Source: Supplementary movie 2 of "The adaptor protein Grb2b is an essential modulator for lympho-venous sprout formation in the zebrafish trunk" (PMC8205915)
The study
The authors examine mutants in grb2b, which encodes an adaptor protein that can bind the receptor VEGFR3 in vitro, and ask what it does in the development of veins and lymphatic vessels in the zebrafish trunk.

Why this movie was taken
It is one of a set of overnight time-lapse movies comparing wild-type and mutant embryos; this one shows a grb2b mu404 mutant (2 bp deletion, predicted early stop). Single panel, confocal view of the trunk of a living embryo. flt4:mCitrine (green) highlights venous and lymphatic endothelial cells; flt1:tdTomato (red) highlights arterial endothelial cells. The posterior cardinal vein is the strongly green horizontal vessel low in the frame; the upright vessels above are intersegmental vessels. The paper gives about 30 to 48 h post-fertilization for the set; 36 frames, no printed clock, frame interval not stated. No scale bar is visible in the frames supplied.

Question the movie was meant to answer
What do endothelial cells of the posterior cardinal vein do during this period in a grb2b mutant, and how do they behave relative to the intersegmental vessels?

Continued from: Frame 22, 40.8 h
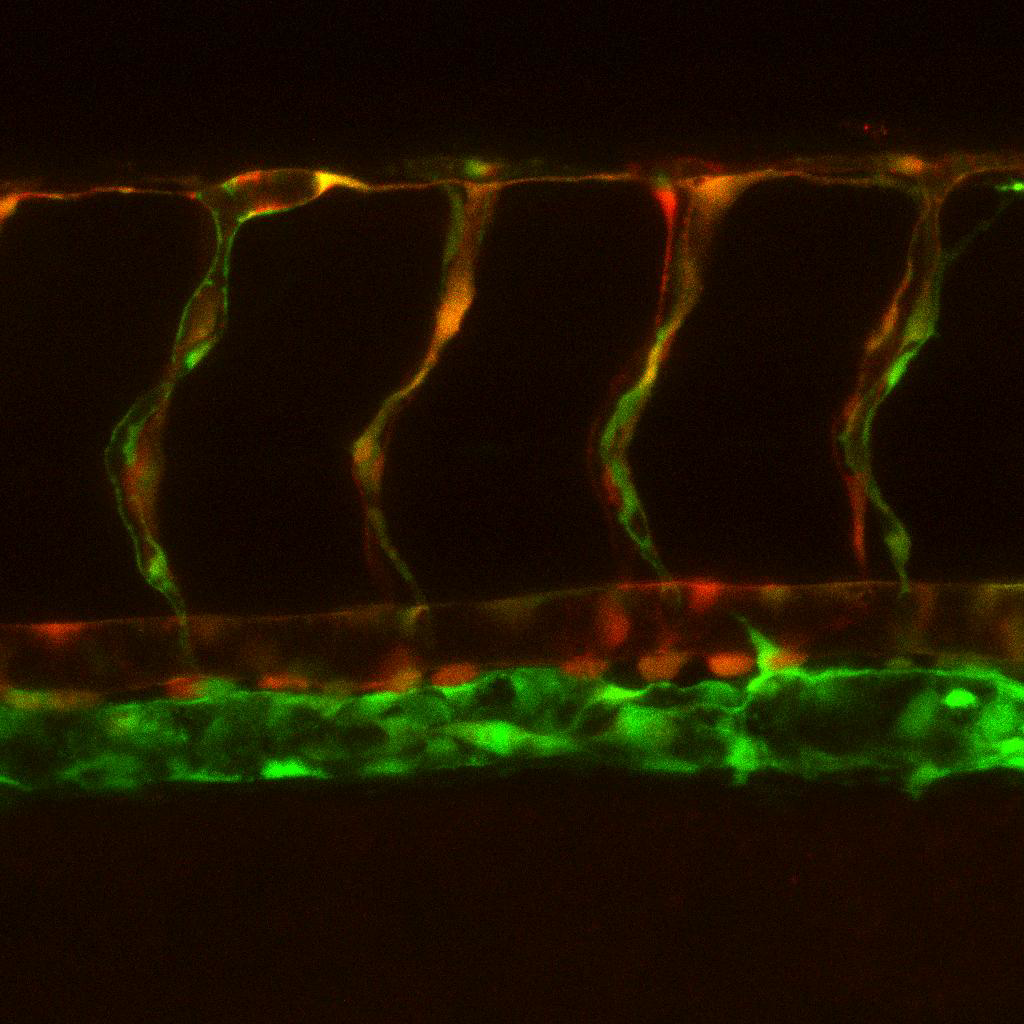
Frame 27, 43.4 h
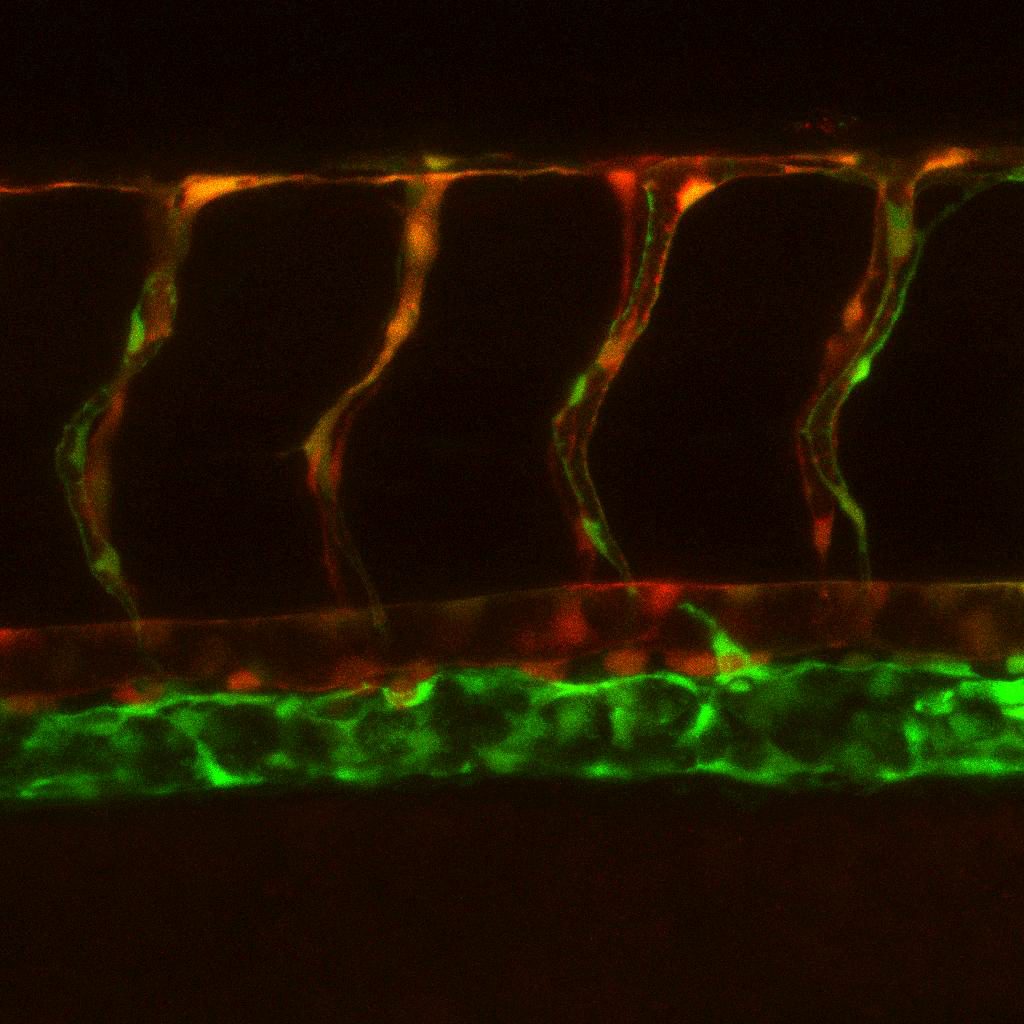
The venous sprout is reaching toward the fourth intersegmental vessel again, so its earlier stall was a pause. Its tip draws out into a thin process by 41.8 h, about 70% of the way up the aorta, slips back to half that height at 42.9 h and has recovered by 43.4 h, without visibly touching the vessel base. The cell body stays rooted in the vein, and from 42.9 h its base can be seen to ring a round flt1-positive cell at the aortic floor. No second sprout appears, which suits weak outgrowth in this mutant, though slow migration and poor adhesion would look alike.

The intersegmental vessels are tubulating independently. The fourth becomes paired walls along almost its whole length by 41.3 h, and its reopened dorsal junction now stays open to 43.4 h, so one arterial lumen is stabilising. In the second vessel's anastomosis, the mCitrine-rich cell rounds up within the cavity at 41.3 h and splits it into pockets, which shrink by 42.9 h and are essentially closed by 43.4 h. In the third, a double-marked cell rounds up at 42.3 h, re-elongates, and leaves two swellings by 43.4 h, probably a division.

Below the third vessel, the vein's dorsal wall cups a round flt1-positive cell from 42.9 h. It may be a haematopoietic cell leaving the aorta to enter the vein, as in wild type, but overlap is possible.

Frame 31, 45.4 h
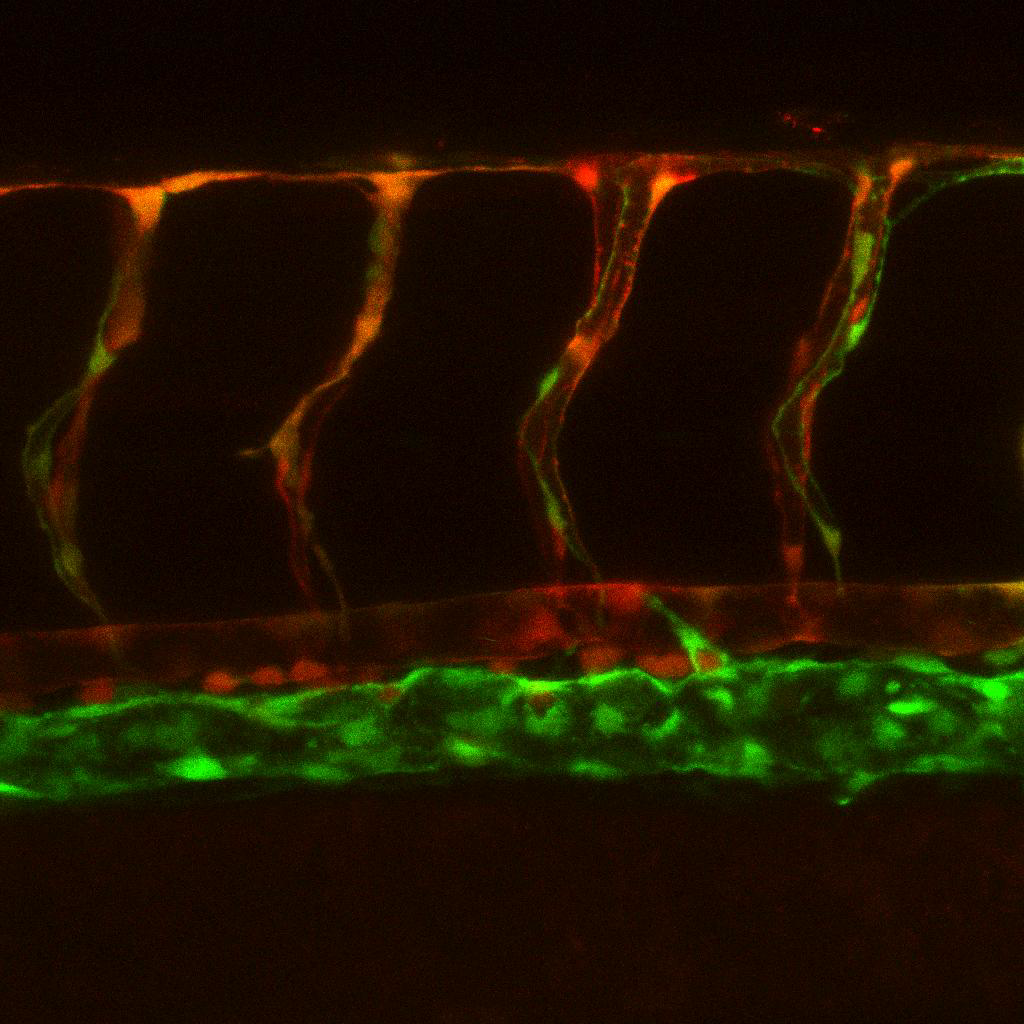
The venous sprout is inching upward but has not connected. Its process extends to about four-fifths of the aorta's height by 45.4 h, and from 44.4 h its faintest end trails up to the roof itself, overlapping an flt1-rich cell there on the side facing the fourth vessel. It still stops short of that vessel's base, and the cell body remains at the vein. Some nine hours after the first protrusion, this fits slow or weak migration in the mutant, and no second dorsal sprout appears. A small, persistent process emerges from the ventral wall at 44.4 h, so venous cells elsewhere can still protrude.

In the third vessel, the upper of the two swellings reaches the dorsal junction by 43.9 h while the lower stays put, supporting division followed by dorsal migration. A cavity beside that junction opens at 43.9 h and has largely collapsed by 44.4 h. The vessel's mid-level side process lengthens but carries both markers and lacks a venous link, so it is probably not a lymphatic precursor. In the fifth vessel, an flt1-rich cell body slides steadily down the lower stalk toward the aorta.

The aortic floor beads into a row of flt1-positive cells by 45.4 h, probably emerging haematopoietic cells. Below the fourth vessel, a round flt1-positive body appears in the vein's upper wall at 43.9 h; it may have come from the aorta, but overlap is possible.

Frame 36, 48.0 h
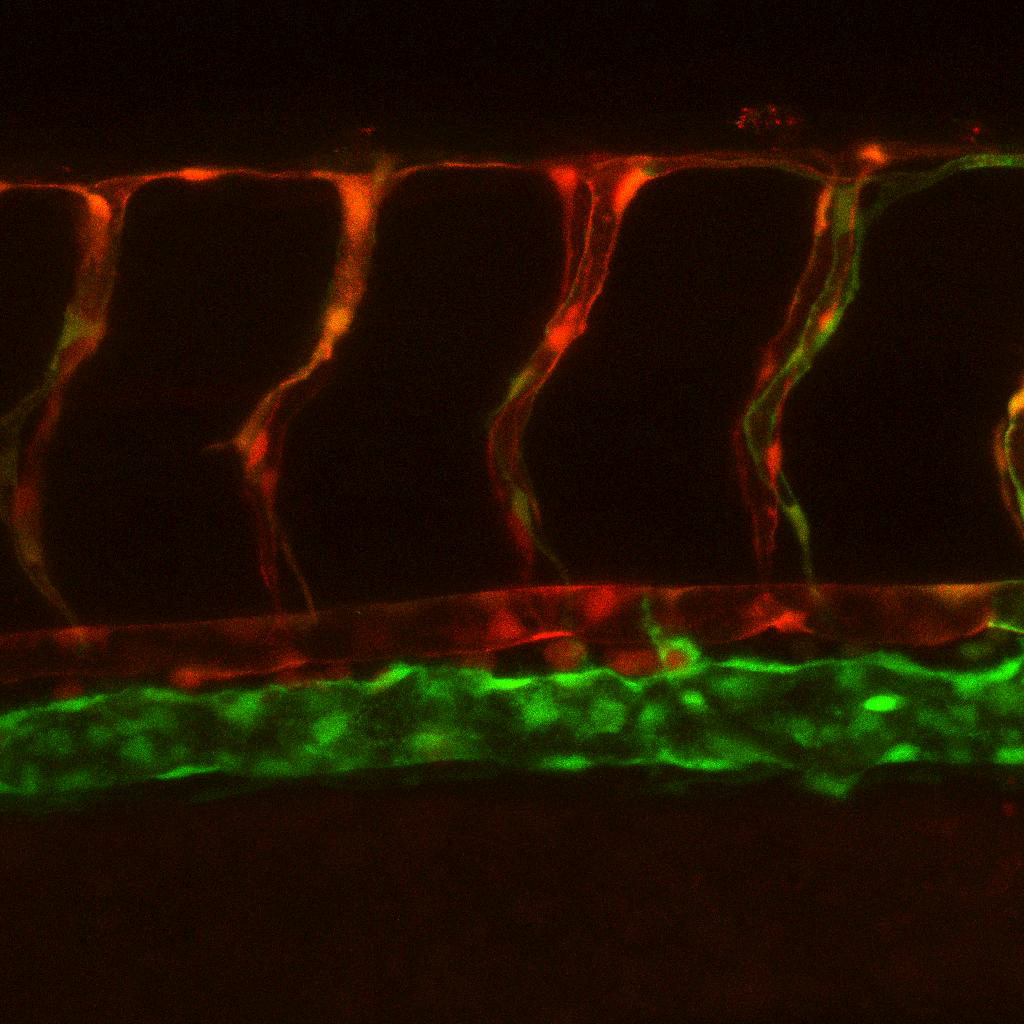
The movie ends with the venous sprout still searching rather than connected. Its process toward the fourth intersegmental vessel draws back after 45.4 h. At 47.0 h a hair-thin filopodium branches upright and just crosses the line of the aortic roof in projection; only a trace lies beyond the roof at 47.5 h and none at 48.0 h, when the whole dim process points upward, away from the vessel. The base rounds around an flt1-positive cell and stays rooted in the vein. No cell body crosses the aorta, no vessel is visibly contacted, and no second dorsal sprout has formed. The ventral process also blunts. In wild type, sprouts would usually have made venous connections or reached the myoseptum by now, so this segment fits defective outgrowth rather than slight delay.

The intersegmental vessels become flt1-dominated as their mCitrine fades, by roughly a quarter to a third in the second and fourth over these 2.5 h, while the vein barely dims. This probably reflects arterial maturation without venous input, since bleaching alone should dim both. In the fifth vessel, the descending flt1-rich cell body enters the aorta at 45.9 h and stays there, and the stalk behind it opens into paired walls. Endothelial cells of future arteries often orient ventrally, against flow (PMC6737902), so this is probably upstream migration clearing the vessel's root.

The aortic bead row breaks up by 45.9 h, so some beads may have been reshaping floor cells rather than emerging blood cells. The flt1-positive body in the vein's upper wall below the fourth vessel persists until 47.5 h, when it looks divided or fragmented, then disappears, perhaps into circulation.

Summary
The trunk first builds arterial intersegmental vessels. In wild type, Vegfc-Flt4 signalling then sends sprouts from the cardinal vein that convert some of these vessels into veins or form lymphatic precursors. In this mutant the arterial programme ran well. Intersegmental cells moved dorsally from 30 to 34 h, the dorsal anastomosis joined up, and lumens opened and often collapsed from about 33.6 h, the fourth vessel's staying open from 41.3 h. The vein was a hollow tube from the start and its wall cells only shifted within it. A wedge in its dorsal wall pointed at the aorta at 32.1–32.6 h and withdrew. Its one clear secondary sprout came from that place, between the fourth and fifth vessels, first as a faint protrusion at 36.2 h. It extended and withdrew processes repeatedly, its finest end reaching the aortic roof at 44.4–45.4 h, and a filopodium crossed the roof line briefly at 47.0 h. By 48.0 h it pointed upright, dim and unconnected. Meanwhile mCitrine faded from most intersegmental vessels while flt1:tdTomato came to dominate, and flt1-positive cells rounded up along the aortic floor, some probably emerging blood precursors.

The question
The movie answers this partly. Venous cells shift, reshape and form protrusions, but only one clear dorsal sprout leaves the vein. It appears at 36.2–38.2 h, reaches toward the fourth vessel up to 45.4 h, and ends at 48.0 h still rooted in the vein, its cell body never having crossed the aorta or visibly joined an intersegmental vessel. A short mCitrine-positive process over the aorta at the posterior edge from about 47 h may be another sprout, but it cannot be followed. The intersegmental vessels keep their aortic roots throughout. In the companion wild-type movie, venous sprouts lie across the aorta from early frames, reach several intersegmental vessels within about a dozen frames and later form a continuous parachordal string; that embryo may start slightly older. In the companion mutant movie, one sprout does join an intersegmental vessel and widens it into a strongly mCitrine-positive vein, while its neighbours become flt1-dominated. So loss of Grb2b seems to make sprouting rarer, later and less reliable rather than impossible. Three embryos, a few segments and approximate timing cannot prove cause or separate delay from failure.

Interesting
1. The sprout's base rings a round flt1-positive cell from 42.9 to 48.0 h, the vein cups another below the third vessel at 43.4 h, and a third body sits in its upper wall below the fourth vessel at 43.9–47.5 h. Venous cells may be embracing blood stem cells, or guiding them into the vein. I have low to moderate confidence, because projection could mimic this. Single optical sections with a runx1 or cd41 reporter would test it.

2. Intersegmental lumens open and close repeatedly, sometimes in more than one vessel in the same half hour (33.6 h), and so does the anastomotic cavity of the second vessel (40.3–43.4 h). Pressure may inflate tubes that lack steady flow. Lumen collapse and reconnection is also reported in about 38% of vessels when secondary sprouts are blocked, where it was linked to early venous pre-patterning (PMC6737902). The companion wild-type embryo also opens and shuts an anastomotic cavity, so this need not be a mutant effect. I am fairly sure of the collapses but not of the cause. Blood-cell imaging, slowing the heart and comparison with wild-type siblings would test it.

3. mCitrine fades unevenly. From 37.7 to 48.0 h the second, third and fourth vessels lose more than half of it while the vein loses under a third; part of the fifth vessel keeps it at 48.0 h, while the third is almost wholly flt1-dominated. Individual cells may silence flt4 at different rates as they mature, or may inherit different amounts of stable reporter. Confidence is moderate that the difference is real, since uniform bleaching would not produce it, although the vein's early dimming from saturation shows that some general loss of signal may contribute. Photoconversion lineage tracing and flt4 transcript imaging would separate these.

